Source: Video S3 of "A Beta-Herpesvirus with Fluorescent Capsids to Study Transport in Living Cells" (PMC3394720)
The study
The authors build murine cytomegaloviruses (MCMV) that carry, besides the normal gene, an extra copy of the small capsid protein fused to a fluorescent protein. They use these viruses to film and track single virus particles in living cells.

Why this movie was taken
It is the untreated condition of an experiment on newly made particles during virus exit; a companion movie shows an infected cell given nocodazole, a drug that depolymerises microtubules. Mouse embryonic fibroblasts were infected with the mCherry version (S-mCherry-SCP) and filmed live at 24 h after infection. There is one channel, mCherry, with intensity in false colour from dark blue (low) to yellow (high). The tagged protein localises mainly to the nuclei of infected cells; the authors take cytoplasmic spots to be most likely virus particles, both enveloped and non-enveloped. Single panel, 5 frames per second, printed clock from 0.0 to 39.0 sec, scale bar 5 µm.

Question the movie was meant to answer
How do the fluorescent spots in the cytoplasm of an untreated infected cell behave over tens of seconds: do they change position, and if so, in what manner?

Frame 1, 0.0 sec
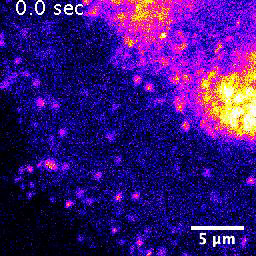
The system is a mouse fibroblast 24 h into MCMV infection, late enough for new capsids to be made and start leaving. In cytomegaloviruses generally, capsids assemble and take up DNA in the nucleus, cross the nuclear envelope, gain tegument and a final envelope in the cytoplasm, and travel to the plasma membrane in vesicles. Cytoplasm is too crowded for objects this large to diffuse far, so long trips usually depend on dynein and kinesins walking along microtubules. This untreated cell shows transport with microtubules intact, the reference for the nocodazole cell.

S-mCherry-SCP is concentrated in a very bright, patchy mass, probably the nucleus where capsid protein accumulates. A second, dimmer bright region lies several µm away, joined to it by a spotted glow; it may be a crowded assembly zone, another part of the nucleus or a nucleus out of focus. Dozens of discrete spots already lie in the dim cytoplasm, some beside the bright regions and many 10 µm or more away, so virus material has probably spread well beyond its site of assembly. Spots differ in brightness, through focus or capsid number; the large one far from the bright mass, with smaller neighbours, may be several particles clustered or sharing a vesicle. Blur hides their true size, and the label cannot separate naked from enveloped particles. One frame cannot reveal which are moving.

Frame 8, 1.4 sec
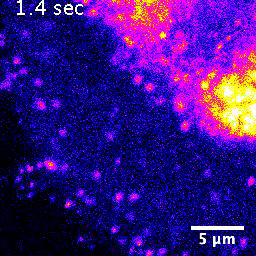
Over these 1.4 s nearly all the cytoplasmic particles stay where they are, so having intact microtubules does not mean that every particle is being hauled at any given moment. A motor-driven cargo at a typical speed of about 1 µm/s would have covered more than 1 µm. Here the large spot far from the nucleus, its string of small neighbours and the pair beside the bright mass all hold their places.

A few spots shift by about 0.2–0.3 µm, among them one of the close pair in the peripheral cytoplasm and a faint particle in the small group near it. Neighbours do not shift with them, so drift of the whole cell is unlikely. The steps are small enough for jiggling within a crowded or tethered space, or for a brief motor tug, and this interval cannot separate the two. The stationary particles are probably held by cytoskeleton or membranes, or waiting to engage motors.

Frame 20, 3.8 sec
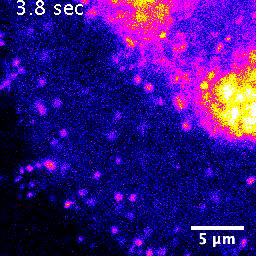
A few particles now creep in one direction for about two seconds, while most of the population stays parked. In the peripheral cytoplasm, one medium-bright particle moves about 0.4 µm roughly toward the nucleus in small successive steps, and a fainter particle nearer the nucleus slides about 0.6 µm on a different heading. Neighbours shift less or not at all, so whole-cell drift cannot explain this.

At roughly 0.15–0.25 µm/s, both are well below typical motor speeds. Persistence hints at a motor pulling against drag or with interruptions, or at a particle riding on a slowly moving membrane; confined random motion could still give such short paths.

The brighter particle beside the first creeper becomes elongated, probably because two overlapping particles are partly separating, although reshaping of a shared vesicle or a focus change is possible. The large peripheral cluster and its string remain in place, strengthening the case that they are held rather than freely diffusing. No long, fast run has appeared among the particles that can be followed.

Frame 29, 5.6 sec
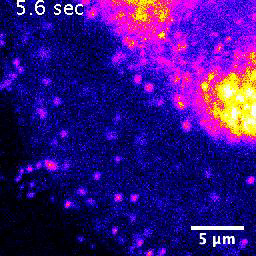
The cell still holds most of its particles nearly in place over these 1.8 s, but the earlier movers keep going. The first creeper in the peripheral cytoplasm advances another 0.4–0.5 µm toward the nuclear side at roughly 0.25 µm/s and is now about 0.9 µm from where it began. Beside it, the brighter particle that had elongated comes apart: a compact particle slides about 0.4 µm on its own heading, roughly sideways to the nucleus, and leaves a dim, blurred one behind. Two overlapping particles separating explains this best, although a dividing vesicle could look the same. A heading kept for several seconds suits a brief or loaded motor pull, or a slowly moving membrane, better than confined random motion, but does not prove it.

In the bright pair farther from the nucleus, one member moves away from its nearly stationary partner and widens the gap by about 0.15–0.2 µm, after having closed it over the first 4 s. That independence suggests the two are not bound to one rigid structure.

The large peripheral cluster and its string of neighbours keep their places, perhaps held along one filament or membrane. No fast, directed run is evident among the traceable particles.

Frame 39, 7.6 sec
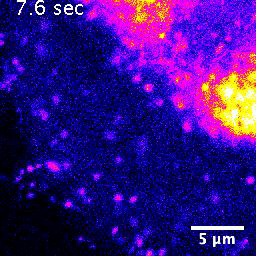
Particles still move as individuals, and one path that looked steady has now turned. The member of the bright peripheral pair that had been moving away from its partner shifts about 0.2 µm, mostly sideways, and the gap closes slightly while the partner hardly moves. A turn like this weakens the earlier suggestion of a motor pull for that particle and fits wandering on a tether or within a crowded pocket, although a switch between opposing motors remains possible. The first creeper slips a little further and then fades out, most likely into another focal depth.

A dim particle near the pair drifts about 0.5 µm roughly parallel to the cell edge, at about 0.25 µm/s, while another, nearer the nucleus, drifts about 0.4 µm away from it. The compact particle that parted from its dim neighbour continues about 0.3 µm on its sideways heading. The large peripheral cluster lengthens and its centre shifts about 0.2 µm toward the cell interior, while its string of neighbours barely moves; probably its particles are rearranging within a shared site, or a vesicle is deforming. No traceable particle makes a long, fast run.

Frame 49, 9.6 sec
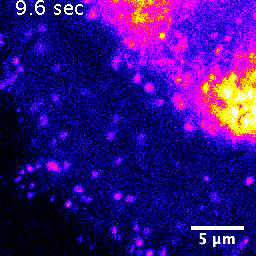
Most particles stay parked, while a few make short, independent excursions that do not share one direction along the cell's nucleus-to-edge axis. The compact, now dimmer particle that came away from its blurred neighbour slides another 0.5–0.6 µm, roughly sideways to the nucleus, at about 0.25–0.3 µm/s. It has kept nearly one heading for about 8 s and covered close to 2 µm. The dim particle near the bright pair likewise continues parallel to the cell edge, about 0.6 µm further at 0.3 µm/s. Such persistence is the best hint so far of a pull, perhaps by a motor under load or by a moving membrane, and is hard to reconcile with confined wandering.

Two medium-bright particles near the large peripheral cluster each shift 0.3–0.4 µm on similar headings, but one has mostly stopped by about 9 s while the other continues. The bright particle just beside them does not move, so cell drift is not responsible.

The mobile member of the bright pair continues back toward its partner, narrowing the gap by about 0.25 µm. Going out and coming back supports tethered or confined wandering for that one. The large cluster holds its place.

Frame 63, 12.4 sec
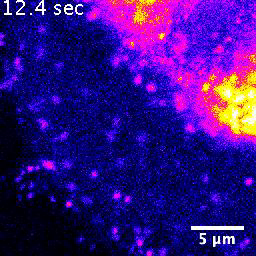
The large peripheral cluster, so far treated as parked, now creeps as a unit. It moves about 0.3 µm away from the nucleus, toward its string of neighbours, at roughly 0.1 µm/s, undoing its earlier small inward shift, while most of the string and the dim particle on its inner side stay nearly put. The idea that it is firmly held therefore needs softening: it can shift within or along its site.

A medium-bright particle nearby travels 0.7–0.8 µm outward on a similar heading at around 0.25 µm/s, slowing near the end. Immobile particles lie beside and between the two, so whole-cell drift is excluded; a loaded motor or locally moving membrane is plausible. The creep is slow for free motor transport, but adenovirus particles, tracked in other cells, show microtubule-dependent drifts at 0.02–0.4 µm/s as well as faster directed runs (PMC3185697), so slowness alone does not rule microtubules out.

The mobile member of the bright pair closes on its partner by another 0.15–0.2 µm, to about 1.1 µm. A few particles dim while others hold or brighten, probably because they move in depth, which uniform bleaching would not produce.

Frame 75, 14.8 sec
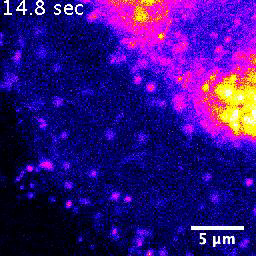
One dim particle in the mid-cytoplasm now gives the best sign yet of directed transport. It creeps about 0.7 µm toward the nuclear side in 2 s, at roughly 0.35 µm/s, then within the last 0.4 s becomes a faint streak about 2 µm long, extending in roughly the same direction. This probably reflects a sudden fast run smeared during the exposure, as when a motor engages fully on a microtubule. Allowing for the particle's own blur, the implied speed is roughly 2–3 µm/s, at or just above the 2 µm/s reached by vesicles carrying pseudorabies virus, another herpesvirus, on their way out (PMC4256261). A membrane carrier being pulled into a tubule is also possible; the signal is too faint to decide.

A second dim, elongated particle slides about 0.6 µm away from its nearly stationary neighbour and fades, perhaps leaving focus. The large peripheral cluster creeps outward another 0.2 µm. The bright pair's gap widens by about 0.1–0.15 µm, this time because the formerly still partner creeps away while the mobile member stays. Most other particles remain parked, so fast movement, if real, is rare and brief.

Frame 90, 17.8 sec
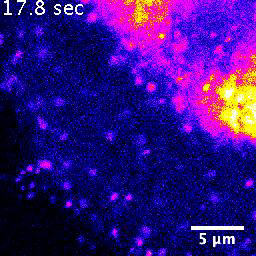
The fast mover from the last interval now looks like a genuine stop-and-go traveller. A single compact particle emerges where the streak's nucleus-facing end was, brightens, and moves little until about 16.4 s. It then creeps roughly 0.5 µm further on much the same heading by 17.8 s, at about 0.3–0.4 µm/s. Run, pause and slower advance along one line fit a cargo on a microtubule, probably under dynein if the track is oriented with its minus end near the nucleus. This strengthens the transport reading and weakens the tubule idea, though a second particle rising into focus remains possible. The brightening probably reflects slowing and better focus rather than added capsids.

The second dim, elongated particle keeps sliding toward the nuclear side, about 0.7 µm further. In the outermost cytoplasm, a dim particle that had come about 0.7 µm one way earlier goes back by a similar distance, mostly before 16.4 s, so some cargoes reverse.

The bright pair's gap widens slightly, mainly because the partner keeps creeping. The large peripheral cluster edges outward another 0.2 µm, and the member of the string nearest to it slips about 0.2 µm out of line. Most other particles remain parked.

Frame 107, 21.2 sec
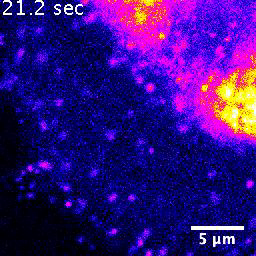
The stop-and-go particle advances again and then parks, so whatever drives it works in short bursts. It moves about 0.5 µm toward the nuclear side by 19.0 s, at roughly 0.4 µm/s and slightly elongated along its heading, then sits compact and nearly motionless for the next 2 s. Repeated advances in a similar direction support intermittent pulling along a track, probably by dynein; the pause could mean motor detachment, an opposing kinesin or an obstacle.

The bright pair separates by about 0.4–0.5 µm, mostly before 19.6 s, then holds its new spacing. The mobile member moves about 0.3–0.4 µm, while its partner, which had already crept about 0.3 µm since 12 s, adds another 0.1–0.15 µm the other way. So confined wandering looks less certain: both members move, and a brief pull or a released tether could produce the step.

A particle beside the bright mass creeps about 0.4 µm away from it, showing that outward and inward movements coexist. The large peripheral cluster and most others remain parked.

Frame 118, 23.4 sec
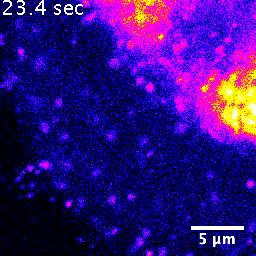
One dim particle in the outer cytoplasm, which came into view beside the second bright region during the last interval, now makes the clearest continuous run so far. It covers about 1.5 µm in 2.2 s on a nearly straight path, slowly at first and then at roughly 0.8 µm/s, and can be followed throughout. That speed is within the usual range for microtubule motors, so a motor-driven cargo is likely here, more convincingly than for the earlier slow creepers. Its path runs past the bright masses rather than straight toward or away from them, so the direction does not tell dynein from kinesin. Its sharpening near the end probably reflects better focus.

A diffuse, probably out-of-focus spot nearby drifts about 0.6 µm on a similar heading, at under 0.3 µm/s. Particles close to both barely move, which argues against drift of the whole cell, though a shared local flow or track orientation is possible.

The medium-bright particle near the large cluster resumes its outward path by about 0.4 µm and now lies roughly 1.8 µm from where it began. The bright pair keeps roughly its new spacing, and the large cluster stays parked. Transport still involves only a small minority at a time.

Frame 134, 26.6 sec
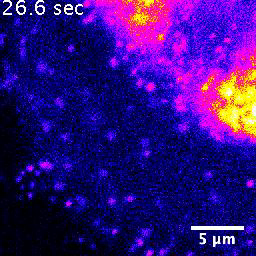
The particle that had just made the clear run drops to a creep: it continues on nearly the same line, away from the second bright region, by about 0.7 µm at a steady 0.2 µm/s. A single cargo can therefore both run and creep, so the slow phase is probably still motor-driven, against drag or with fewer motors engaged.

Two particles in the outer cytoplasm travel one behind the other, as if sharing a track. They begin as a bright particle with a faint tail and barely change until about 25.0 s. The leader then advances roughly 0.8 µm at about 0.5 µm/s, and the follower starts later along the same line, leaving a gap of about 1 µm. The path is roughly parallel to the cell edge, so it does not reveal which motor is pulling. Both dim, probably by leaving focus; a vesicle stretching and dividing could look similar.

In the mid-cytoplasm, the stop-and-go particle that had been advancing toward the nucleus slips about 0.3 µm back, while another particle moves 0.6–0.8 µm toward it, so opposite movements coexist. The large peripheral cluster and most of its string stay parked, and the bright pair nearly keeps its spacing.

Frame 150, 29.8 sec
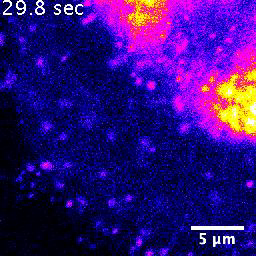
The particle that ran and then crept away from the second bright region speeds up again, showing slow and faster phases on one gently curving path. It covers about 0.3 µm by 28.2 s, then about 0.85 µm more by 29.8 s, rising from roughly 0.2 to 0.5 µm/s and stretching along its heading. A cargo overcoming drag, or recruiting more motors to a microtubule, could behave this way, rather than one wandering in a confined space.

In the mid-cytoplasm, the stop-and-go particle that had slipped back smears into its dim neighbour at about 27.8 s, and by 28.2 s a compact spot lies about 0.75 µm closer to the nucleus. If this is the same particle, as the stretched frames between suggest, it moved at more than 1 µm/s, within the motor range. It then nearly stops.

The diffuse spot near the first traveller sharpens and shifts about 0.5 µm on a different heading, so flow of the local cytoplasm does not explain both; much of its change is probably better focus. The two particles that travelled in file have largely stopped. The bright pair narrows by about 0.15–0.2 µm, and the large cluster stays put.

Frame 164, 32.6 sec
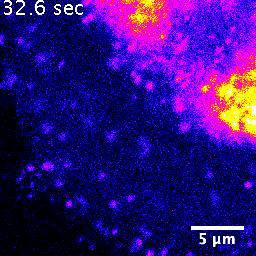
The traveller moving away from the second bright region slows again, so its faster phase was a brief burst. It advances about 0.25 µm by 30.8 s, pauses in compact form until 31.6 s, then creeps another 0.25–0.3 µm on much the same line. It now lies about 4 µm from where it was 11 s ago. Fast, slow, fast, paused, then slow along one path fits a cargo whose motors engage and let go repeatedly, and rules out simple confined wandering for this particle.

Elsewhere in the outer cytoplasm, a dim elongated particle shifts 0.6–0.8 µm toward the nuclear side, mostly by 31.2 s, leaving faint signal behind; two overlapping particles may be separating. In the mid-cytoplasm, the stop-and-go particle goes back outward by about 0.6 µm and merges with its dim neighbour. Such repeated shuttling suits opposing motors or a tether, and shows little net transport.

A diffuse spot that has been edging away from the bright mass covers about 0.8 µm outward at 0.3 µm/s, so outward movement near the nucleus is present too. The spot that had sharpened blurs again, supporting a focus change. The large cluster, bright pair and most others remain nearly parked.

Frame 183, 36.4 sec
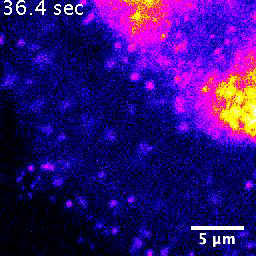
The cell's traffic remains brief and local, and the traveller moving away from the second bright region is now lost. It shifts only slightly, fades from about 33.8 s and is gone by about 34.5 s, most likely into another focal depth, since neighbours do not dim with it. Its onward path is therefore unknown.

In the mid-cytoplasm, the shuttling particle stretches by nearly 1 µm toward the nuclear side at about 35.4–35.6 s and then reappears as a compact spot partway along that line, a short pull of the kind it has made before. At the edge of the bright glow, one blurred spot resolves into two particles. The outer one moves about 0.5 µm away from the glow by 33.8 s, at roughly 0.4 µm/s, then parks about 1.4 µm from its partner. A short motor pull could separate them, although the inner particle may simply have come into focus.

The faint particle that had moved toward the nucleus slips back about 0.6–0.7 µm, so that step gave little net transport; opposing motors or a tether could explain this. The large cluster stretches in place again, and the string member that had slipped out of line moves another 0.4 µm away from it. The bright pair and most others stay parked.

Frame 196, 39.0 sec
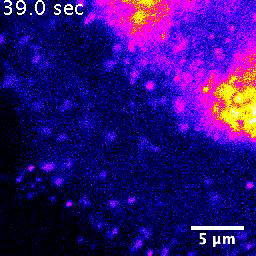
Over the last 2.6 s the cell keeps to its pattern of many parked particles and a few short excursions. In the mid-cytoplasm, the shuttling particle parts from its dim neighbour again: it is distinct by 37.6 s, then creeps about 0.3–0.4 µm obliquely toward the nuclear side, leaving faint signal between them. Repeated returns still fit opposing motors or a tether.

Just outside the bright glow, a spot dims and stretches by about 0.5 µm while its bright neighbour stays fixed. Two particles had merged into this spot during the previous interval, so they are probably separating again, although a deforming vesicle could look similar. The large cluster and bright pair hold their places.

Across 39 s, the particles therefore do change position, but individually, in slow, stop-and-go or back-and-forth steps, with rare runs near motor speed. Among those that could be followed most of the way, about half stay within 0.25 µm of where they began, while roughly a third end more than 0.5 µm away, including the medium-bright one that crept about 2.3 µm outward. Microtubule transport probably drives the straighter runs, although this untreated cell alone cannot establish that; the nocodazole cell supplies the test.

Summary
This infected fibroblast moves a small, changing minority of its cytoplasmic virus particles at any moment, though over 39 s the slow movers add up. Capsid protein is concentrated in bright, patchy masses, probably nuclear with perhaps a nearby assembly zone, and dozens of particles already lie up to 10 µm or more away. In cytomegalovirus exit generally, capsids leave the nucleus, are enveloped in the cytoplasm and travel in vesicles, often along microtubules.

Until about 12 s, most particles held or crept 0.2–0.6 µm, but a compact particle that parted from a dim neighbour and a dim one near the bright pair each kept one heading for nearly 2 µm. From 12 to 21 s, the large peripheral cluster edged outward, and a dim particle apparently ran, paused and advanced toward the nucleus. From 21 to 34 s one particle made the longest trip: a 1.5 µm run reaching about 0.8 µm/s, a creep, a second burst and a pause, about 4 µm in all. Two others moved in file, and the earlier stop-and-go particle shuttled until the end. Motors probably drive the straighter paths, while tethering or crowding may restrain the rest.

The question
Yes, the spots change position, but unequally and individually. Of 43 traced most of the way, about half ended within 0.25 µm of their start, about 30% moved over 0.5 µm and about 12% over 1 µm. Some creep at 0.1–0.4 µm/s, with pauses or reversals, and a few run briefly near motor speed. Inward, outward and edge-parallel movements coexist beside fixed particles, so whole-cell drift cannot explain them.

The answer is clear for bright spots and partial for dim ones that leave focus. The best evidence is 21.2–32.6 s (one cargo's run, creep, burst and pause), 14.8–21.2 s (stop-and-go) and 26.6–39.0 s (shuttling). This cell alone does not show that microtubules are required. In the companion nocodazole cell, traced the same way, 3 of 68 particles moved over 0.5 µm and none over 1 µm, which supports a need for them, from one cell each. Slow creep may belong to this too: adenovirus shows microtubule-dependent drifts at 0.02–0.4 µm/s (PMC3185697). Whether moving particles are enveloped is not shown.

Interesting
1. A curved row of small particles at the cell edge mostly keeps within 0.2 µm for 39 s, yet the member nearest the large cluster leaves the line, mainly after 12 s, and ends about 1.4 µm away. Most of the row may be held on a membrane or filament, or be released virus: herpes simplex particles stay attached to the cell surface, largely immobile, after release (PMC11406995). The persistence is clear, the cause uncertain. Membrane and actin labels, plus antibody applied without permeabilisation, could distinguish these.

2. The bright pair changes its spacing (about 1.6, 1.1, 1.8, then 1.7 µm), yet both members end displaced about 0.6–0.8 µm in a similar direction, while a bright particle nearby stays fixed. They may share a slowly moving membrane or cytoskeletal region, which softens the earlier view of independence. I am moderately sure; membrane and microtubule co-imaging with two-particle correlation would test it.

3. Bright patches inside the probable nucleus largely keep their pattern for 39 s. They could be capsid assembly or storage sites, but this is tentative. DNA and viral replication-compartment labels, photobleaching recovery and correlative electron microscopy would test it.

